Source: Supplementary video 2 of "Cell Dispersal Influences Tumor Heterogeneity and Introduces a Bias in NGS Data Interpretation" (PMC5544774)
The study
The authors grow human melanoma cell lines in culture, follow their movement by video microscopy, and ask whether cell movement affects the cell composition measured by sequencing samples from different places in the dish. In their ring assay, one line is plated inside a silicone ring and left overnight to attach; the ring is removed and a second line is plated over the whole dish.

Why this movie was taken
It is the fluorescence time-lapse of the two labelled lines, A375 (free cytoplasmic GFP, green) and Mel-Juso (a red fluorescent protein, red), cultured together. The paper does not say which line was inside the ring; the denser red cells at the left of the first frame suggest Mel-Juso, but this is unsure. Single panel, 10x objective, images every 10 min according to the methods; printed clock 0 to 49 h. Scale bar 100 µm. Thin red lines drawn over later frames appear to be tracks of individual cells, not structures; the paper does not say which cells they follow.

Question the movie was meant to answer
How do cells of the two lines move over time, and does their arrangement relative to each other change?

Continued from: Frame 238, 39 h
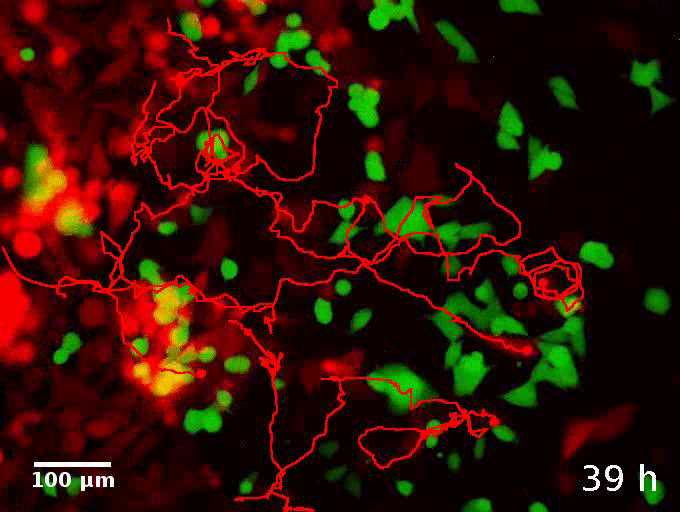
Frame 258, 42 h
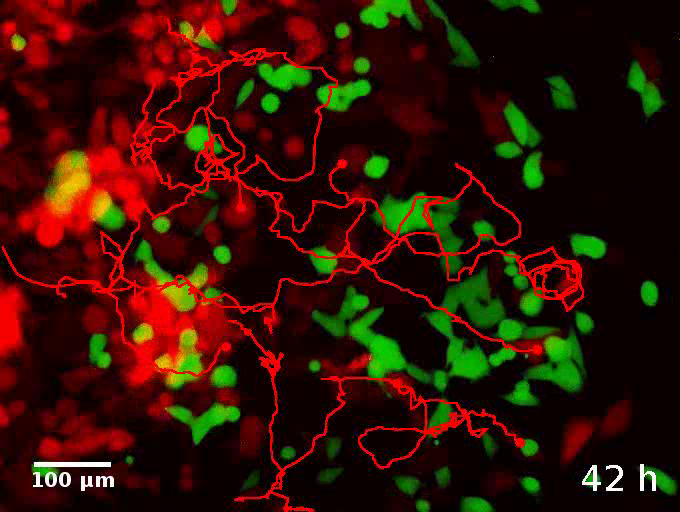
Mel-Juso and A375 cells can also travel together. The separate mixed island in the upper crowd shifts about 25–40 µm outward by about 42 h, carrying its A375 core and bright Mel-Juso cells in roughly the same arrangement. Shared adhesion, with traction from peripheral cells, could move such a clump; pulling by unseen neighbours is a guess.

The merged central island rearranges instead. Its A375 column divides into an upper branched group and a lower cluster as Mel-Juso signal fills between them, while one A375 cell slips out on the outer flank. The Mel-Juso immigrant moves another 50 µm to the outer margin. Below, a rounded A375 clump spreads into an angular group, consistent with renewed substrate adhesion.

Beside the island, a two-lobed A375 body separates into two cells that later rejoin, as either sisters or chance neighbours could. Just outside the crowd, one round A375 cell does divide, splitting in a single step at about 40 h. In the upper crowd, two A375 groups converge, then partly loosen.

One tracked Mel-Juso moves about 45 µm outward, another probably 80 µm crowdward, while the polarised cell advances only about 15 µm: still no collective front.

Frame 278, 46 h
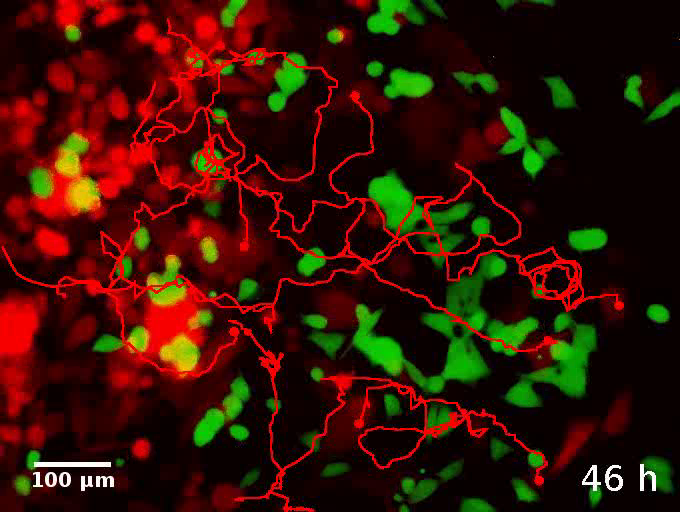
Mel-Juso cells in the central island contract into a compact mass while its A375 branches break up. The bright Mel-Juso area narrows from roughly 120 to 80 µm, and A375 cells remain as an upper cap and a lower cluster, with others left loose around them. Adhesion plus contraction still fits. Beneath, the angular A375 group draws into rounded and oval cells, so its spreading at 42 h was temporary. Just above the island, a round A375 cell divides in one step at about 43.5 h.

The mixed island in the upper crowd loosens instead: an A375 cell on its outer flank comes to overlap Mel-Juso within the first hour, then the A375 core resolves into separate rounded cells as Mel-Juso thin around them.

Farther out in the upper crowd, two A375 groups part, one probably moving 80 µm outward. On the open substrate, a round A375 cell joins a nearby group by 43 h.

A tracked Mel-Juso cell escapes its tight loops around 44–45 h, moving about 75 µm outward. Another goes 70 µm crowdward, while the polarised cell barely advances, so individual wandering persists.

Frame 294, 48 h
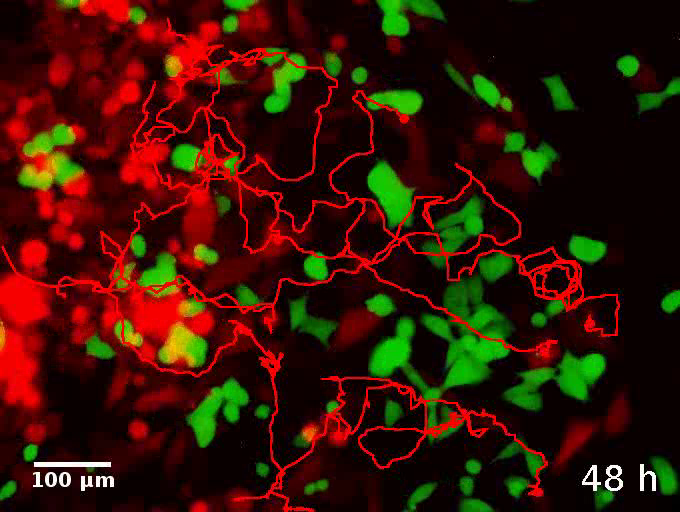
Mel-Juso cells in the central island loosen again, so the contraction at 46 h was temporary. Their bright mass widens from about 80 to 105 µm as rounded cells separate at its outer flank. The A375 cap loses much of its overlap with Mel-Juso, either by crawling off or because Mel-Juso withdraw, while the lower A375 cluster remains. In the mixed island of the upper crowd, A375 cells instead gather by about 47 h, then reopen around Mel-Juso, again fitting reversible adhesion. Beneath the central island, loose A375 cells rejoin into a curved group.

On the open substrate, one branch of a large A375 body separates early while the rest rounds up; neighbouring cells parting or division could explain it. Farther out, an A375 star becomes a chain and then splits, favouring several cells over one.

One tracked Mel-Juso moves about 70 µm outward to an A375 neighbour. The cell that escaped its loops turns back about 40 µm, so that escape did not become sustained dispersal. The polarised cell remains stalled.

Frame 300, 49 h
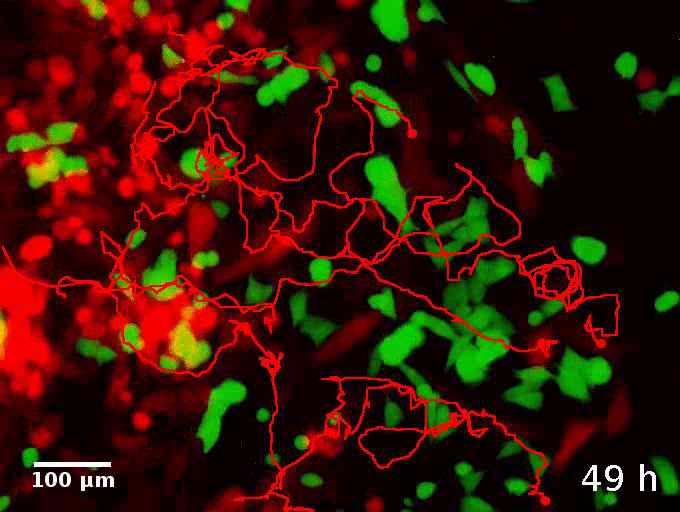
Mel-Juso and A375 cells are still exchanging contacts as the movie ends, without sorting apart. In the central island, the lower A375 cluster opens into separate lobes while more of it overlaps Mel-Juso, and the upper cap stays in place. At the mixed island in the upper crowd, rounded A375 cells along the upper side elongate, probably renewing substrate adhesion. The curved A375 group below the central island smooths into one elongated body, as expected if its cells pull closer.

On the open substrate, a small A375 cell comes free of its Mel-Juso partner, which broadens, again favouring overlap over fusion. Near the central island, a Mel-Juso spindle lengthens to about 90 µm.

Tracked Mel-Juso cells move only about 15–30 µm, and the polarised cell stays stalled. Over 49 h, individual wandering has put A375 cells inside Mel-Juso islands and carried most tracked Mel-Juso cells outward, so dim Mel-Juso now reach over 100 µm farther than at the start. The densest zone has not moved. A375 also multiply: repeated one-step splits accompany a rise in A375-covered area to about 2.5 times its starting value, with spreading and arrivals from outside the view adding to it.

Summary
A375 and Mel-Juso share the dish as independently crawling cells that also multiply. At 0 h Mel-Juso crowd one side, while mostly rounded A375 are scattered across the open substrate and within the crowd. Many A375 elongate by 4 h, as expected during attachment and spreading. Mel-Juso condense into islands by 7 h, and these loosen and re-form throughout. Adhesion and probably actomyosin contraction draw cells together, and motility pulls them apart. Mel-Juso grown alone in the study's monoculture movie also gather and spread, so A375 are not needed for clumping.

A375 divide from the first hour. About two dozen round A375 each split into two equal lobes between successive images, often blebbing; this is a minimum, because crowded cells could not be scored. A375-covered area grows about 2.5-fold, from roughly 31,000 to 77,000 µm², most of it on the open substrate. Spreading and cells entering the view contribute too.

A375 move into and out of the islands from 12 h. Members pass between islands at 33–36 h, the two nearest islands merge by 38 h, and a separate mixed island shifts as a unit by 42 h. The densest Mel-Juso zone stays on its original side.

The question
The movie answers this partly. Mel-Juso tracks at 13, 26, 36 and 49 h diverge, double back and loop, so each cell wanders on its own. The sum of these walks is nevertheless outward: six of the eight cells tracked from the first few hours end about 70–430 µm farther from the crowd. The dim outer margin of the Mel-Juso population moves out by about 115 µm by 26 h, then slows. Random walks from a dense edge into free space would do this. So would contact inhibition of locomotion, in which colliding cells stop and repolarise away from each other (PMC4761371).

The arrangement also changes locally. The share of A375 area in the crowd that lies over bright Mel-Juso rises from about 16–20% in the first 10 h to 40–55% after 16 h, and from below to above what chance placement gives. Local mixing therefore builds up, although individual contacts are reversible. Neither full mixing nor sorting occurs by 49 h.

The tracks follow Mel-Juso, so A375 speed and direction remain unmeasured. One field cannot separate migration from growth, or show whether cell composition changes across the dish.

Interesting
A polarised Mel-Juso cell covers roughly 150 µm between 26 and 36 h, then only about 40 µm by 49 h, among A375. Crowding or contact inhibition could stall it. I am confident of the slowing but unsure of its cause. Speed could be compared at varied A375 densities, and after replacing A375 with unlabelled Mel-Juso.

Another Mel-Juso cell loops within a gap about 70 µm wide, seen at 36 h, and escapes around 44–45 h. A375 neighbours may confine it, or its polarity may turn persistently. The looping is clear; confinement is a guess. Isolated cells and micropatterned gaps would distinguish these.

Several A375 split at 10, 11 and 34 h and then return to one outline within about an hour. Sister cells may press together, or the furrow may regress and leave a binucleate cell. I am confident of the splitting and closing, not of the outcome. Nuclear and membrane labels would decide it.

Some A375 are barely attached: one rounded body jumps about 80 µm in 10 minutes at 25 h, and another vanishes from a Mel-Juso cell at 36 h. Cells carried this way could add to mixing without crawling. Gentle washing before imaging would test this; confocal stacks would show whether A375 overlapping Mel-Juso lie above, below or between them.

